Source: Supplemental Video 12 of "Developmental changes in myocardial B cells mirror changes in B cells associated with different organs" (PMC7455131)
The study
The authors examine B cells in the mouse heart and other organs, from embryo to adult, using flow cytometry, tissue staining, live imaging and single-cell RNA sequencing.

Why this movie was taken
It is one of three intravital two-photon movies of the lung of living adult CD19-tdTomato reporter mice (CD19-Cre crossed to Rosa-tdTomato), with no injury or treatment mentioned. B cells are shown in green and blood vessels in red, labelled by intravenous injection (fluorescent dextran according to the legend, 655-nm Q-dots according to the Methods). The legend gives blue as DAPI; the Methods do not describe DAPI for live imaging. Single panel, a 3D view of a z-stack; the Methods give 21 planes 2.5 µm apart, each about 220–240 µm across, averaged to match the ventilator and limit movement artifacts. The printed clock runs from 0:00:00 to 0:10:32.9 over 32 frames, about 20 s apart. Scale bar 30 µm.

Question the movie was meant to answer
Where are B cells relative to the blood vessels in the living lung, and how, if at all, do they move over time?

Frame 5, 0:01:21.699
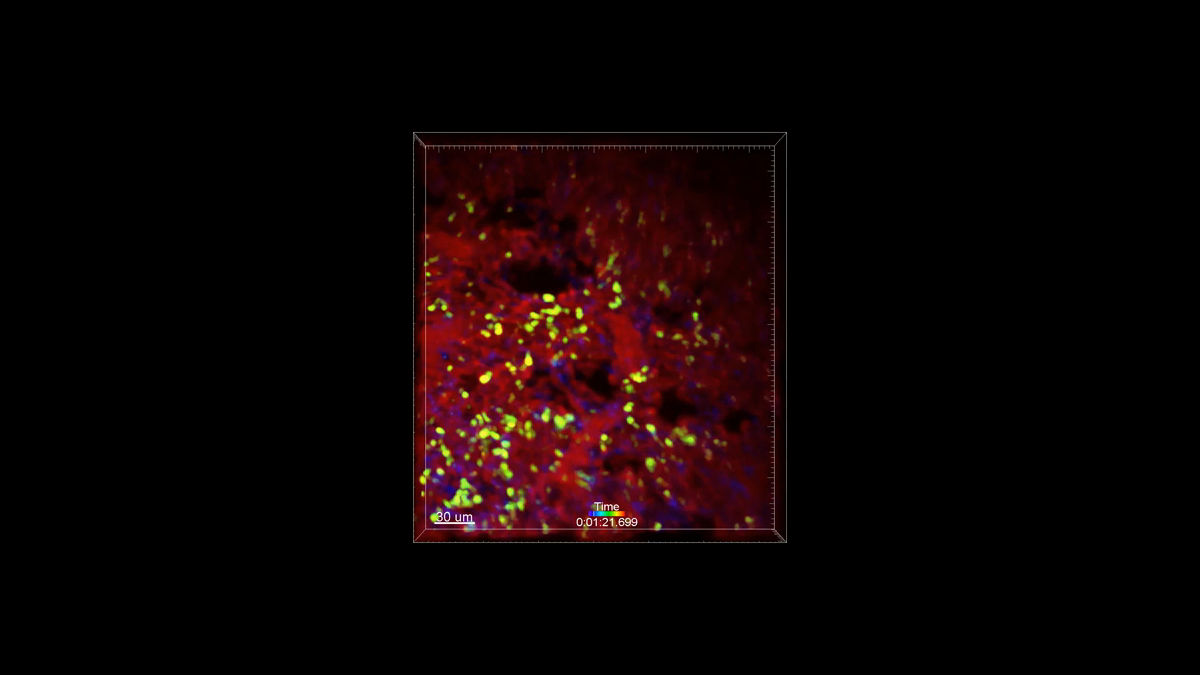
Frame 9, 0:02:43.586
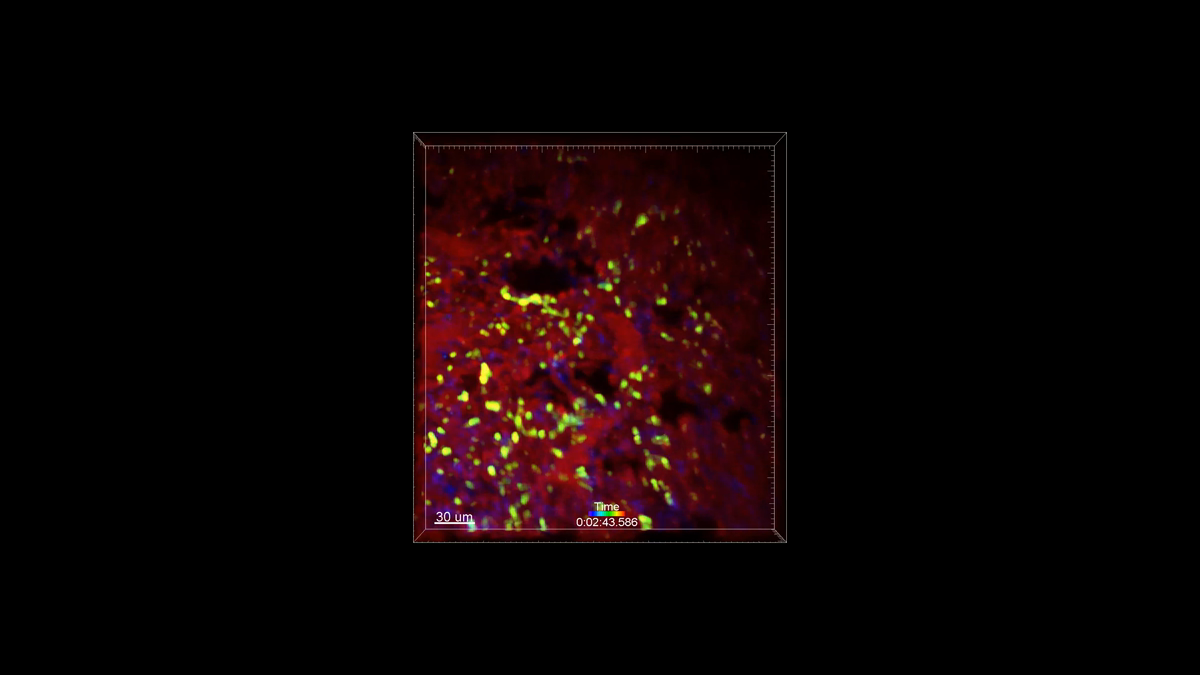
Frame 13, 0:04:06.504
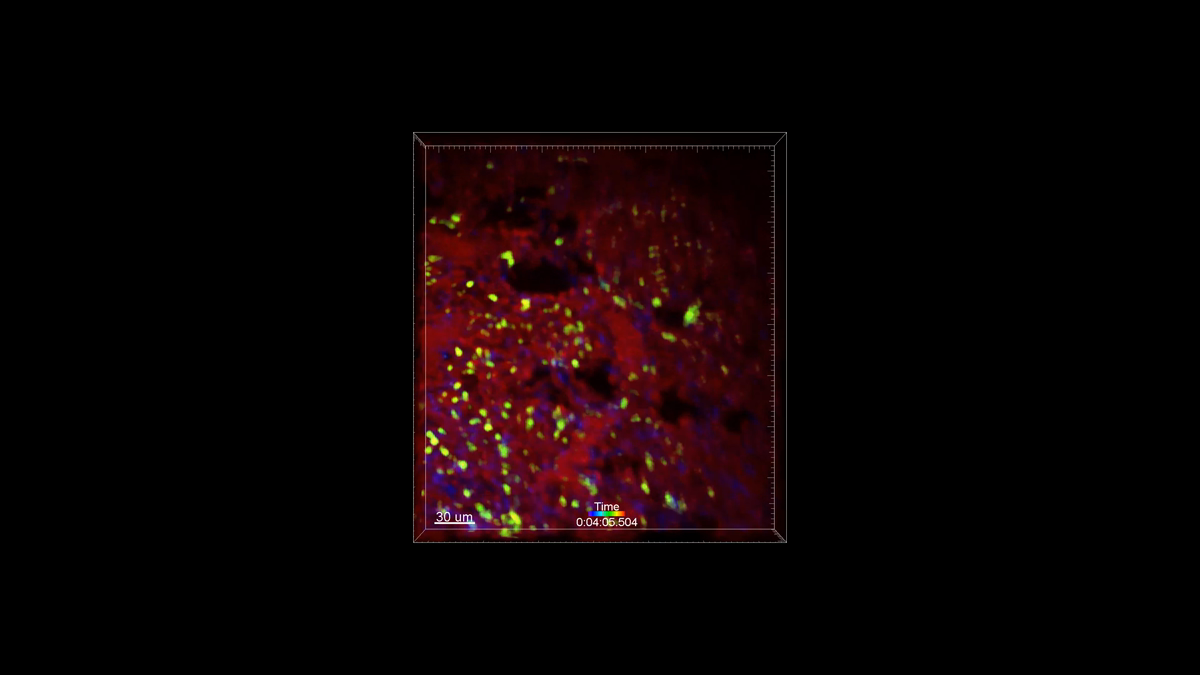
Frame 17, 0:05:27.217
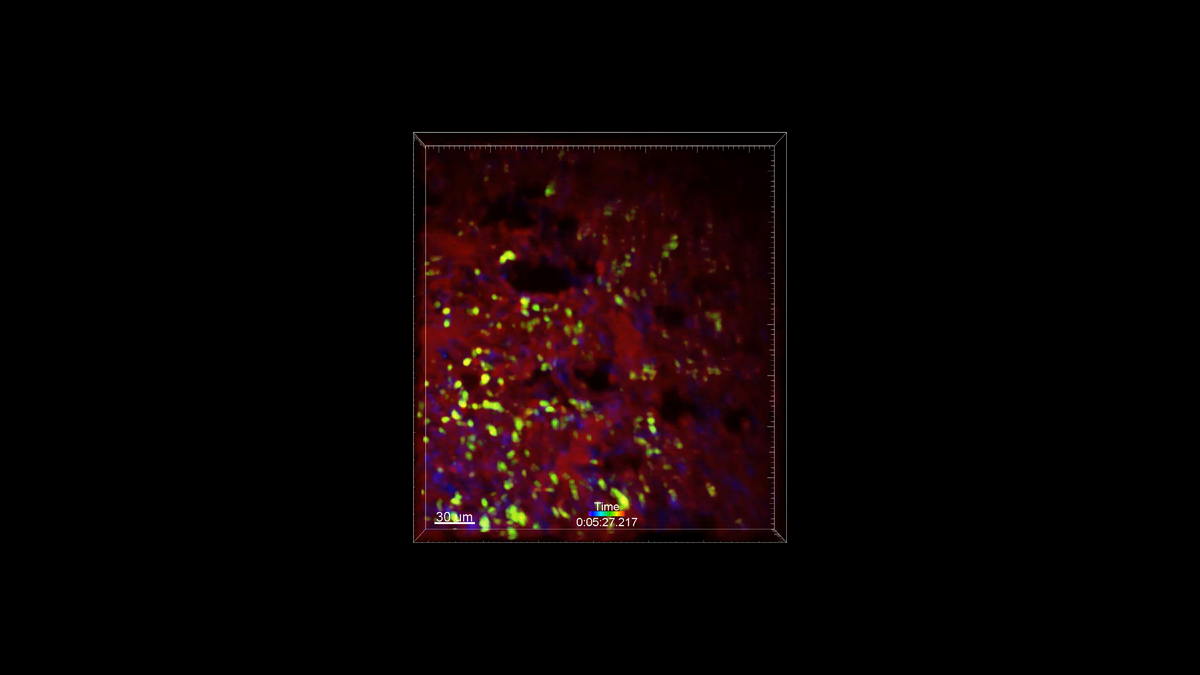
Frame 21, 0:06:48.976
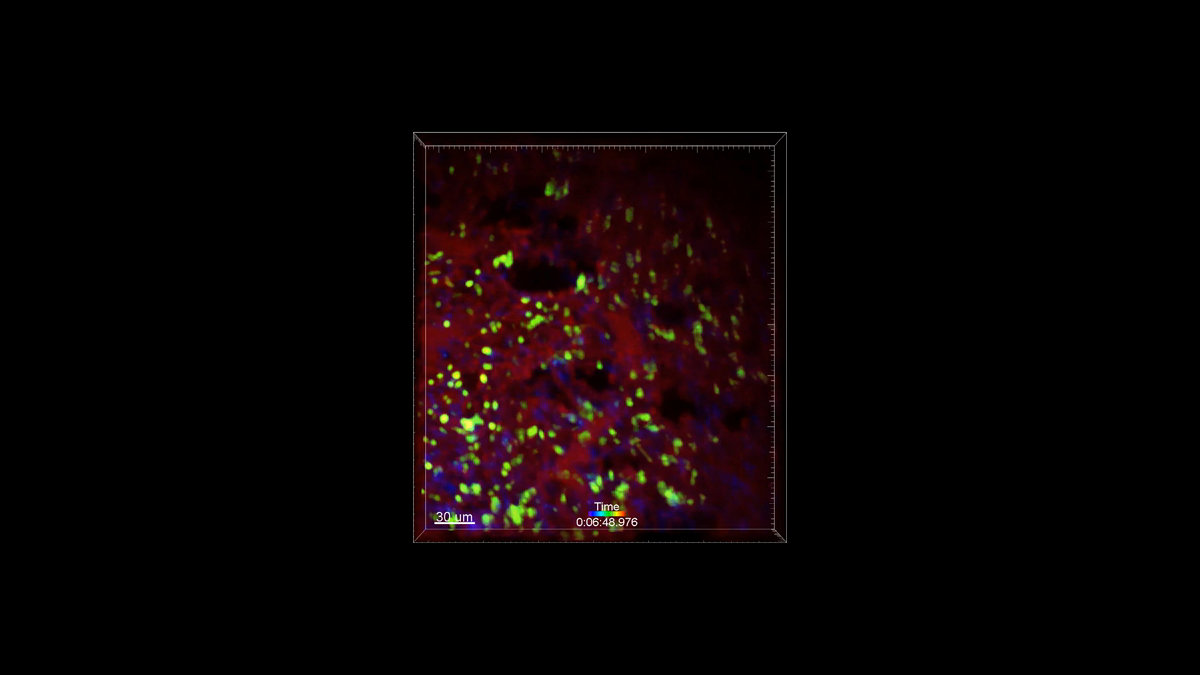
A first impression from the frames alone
One micrometre-scale site empties and is then refilled in the same place, holding a B cell for most of the movie. In the close-ups, a bright tdTomato body lies within about 2-3 µm of the same point in frames 2, 4-6 and 9-11. The site is empty in frames 12-14, then filled in every frame from 15 to 32. The notes treat this as two separate holds. Together they show one address that is left and re-used while neighbouring segments turn over in 20 s. A fixed trap would explain this: a narrow segment, a patch of adhesion ligand or a retaining neighbour cell (inference). A single B cell that briefly left the imaged depth would also fit. The last stay, nearly six minutes, is far longer than a simple wedging delay in a flowing capillary would suggest.

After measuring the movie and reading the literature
One lung capillary spot repeatedly holds B cells
In one movie of a living mouse lung, one spot beside an air space held a bright B cell, stood empty for about a minute, and then was filled again for almost six minutes within about a micrometre of the same place, but the movie cannot tell whether one cell came back or a new one arrived.

What cannot be decided comes first. The movie samples every 20 s and is a rendered projection, so it cannot show whether one B cell returned or another arrived, at what depth, or what held it. And the effect does not clearly repeat: the second lung field, Video 11, has 4 re-used stop sites of 109, no more than traffic predicts (p 0.35), and only 1 after a mostly dark gap. Video 13 lasts 19 s and says little.

What is seen is sound. On the wall of a small air space a bright body occupies one spot in frames 1-6, 8-11 and 15-32, 28 of 32 frames, and is absent in frame 7 and frames 12-14. Successive stays are centred 0.4 to 1.6 µm apart. The gap is local: five stationary bodies 29-84 µm away stay lit through it, and drift is slow. One complication is a dimmer body 3 µm away, seen alone in the gaps, which blurs the early frames and probably is the body of frame 1.

Is this more than traffic? The spot was picked because it stood out, so I counted all stops of at least 4 frames in Video 12. Of 83 stop sites, 7 were left dark for at least two frames and used again, against 2.8 if stops fell where passing cells were seen (p 0.015) and 2.0 with jittered positions (p 0.002). Five had mostly dark gaps, against about 1.4. An earlier pair count weakened when three dark frames were required (p 0.10). So there is a modest excess in one field, and about three of the seven may be chance.

The simplest account is that capillary shape or the vessel wall favours some stopping points and B cells use them in turn. This is inference. A single cell stepping aside, or two overlapping capillaries, remains possible. Even the six-minute stay may not be one cell. Its length needs no special trap: neutrophil transit through lung capillaries is cited as 2 s to 20 min, and another body here stays the whole movie.

The source paper says lung B cells flow, slow or pause; its Figure 6C shows stills, and no re-use or timing was found in the passages read. The nearest result I opened is in brain, where a subset of capillaries stalls repeatedly. What is left as new is small: the same habit for B cells in one lung field.

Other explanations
1. One B cell stepped a few µm aside or in depth and returned: about 28%. For: 20 s sampling; bright bodies 5 and 11 µm below the site at frame 14; centre scatter while occupied 0.6-0.8 µm against 0.15-0.24 µm for an immobile body. Against: nothing bright at the site in frames 12-13.

2. Two cells in different capillaries that overlap in projection: about 14%. For: no usable depth, and a dim second body 3 µm away. Against, weakly: the bright body's colour is alike in frames 5-6, 9-11 and 15 (R 243-252, B 58-70). But it is less red and less blue in frames 3, 8, 16, 18, 22 and 23, which could be depth or another cell.

3. Chance re-use of a busy capillary: about 5% for this site; but chance predicts 2.8 of the 7 re-used sites in Video 12 and nearly all of those in Video 11.

4. Focus, drift or stitching artefact: about 3%.

Also open: whether frames 15-32 are one cell. The blob is 24 and 21 µm² in frames 16 and 22 against a mean of 36, so replacement between samples is possible; its size varies no more than at other long stops.

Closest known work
Nearest opened: PMC10495839 (passages). In mouse brain cortex a subset of capillaries stalls repeatedly and not randomly across the network; neutrophil adhesion is suggested as a cause. Same: fixed capillary places that stop flow again. Differs: brain, whole segments, red-cell flow; not B cells, not lung.

PMC7455131 (source, passages opened): same movie; pausing of lung B cells, no re-use or timing found.

PMC8089477 (passages opened): neutrophils held in resting lung capillaries (tethering, crawling, adherent), cited transit 2 s to 20 min. Same organ and intravascular holding; other cell, no re-use of an address in the passages read.

PMC8962364 and PMC13419584: abstracts in search results only, not opened. The source's ref. 13 on heart B cells was not found.

Left as new: re-use of a micrometre-scale stopping point by the lung's B cells, in one movie.

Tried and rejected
Stops are real: 111 runs of at least 4 frames against 39 in permuted frames. Loose re-use count (31 pairs against 3.6) and out-of-run occupancy (0.30 against 0.03): not used as main evidence, since many gaps are partial or masked and may be detection flicker. Of the 21 long stops in a check, six have no re-use at all outside the run, and for two more it is at or below jitter level or within 0.01 of it. Pair counts replaced by site counts because they counted two sites twice; the 3-dark-frame version was not significant against traffic (p 0.10). Video 11 negative on the dark-gap test. Video 13: strict pairs 8, 5 and 3 against 47, 35 and 29 by traffic; most stops last much of the 19 s, so it is uninformative. Global dimming as cause of the gap: rejected. Cell identity from size and colour: inconclusive, display near saturation. A check returned nothing; rerun as 18 and 20.

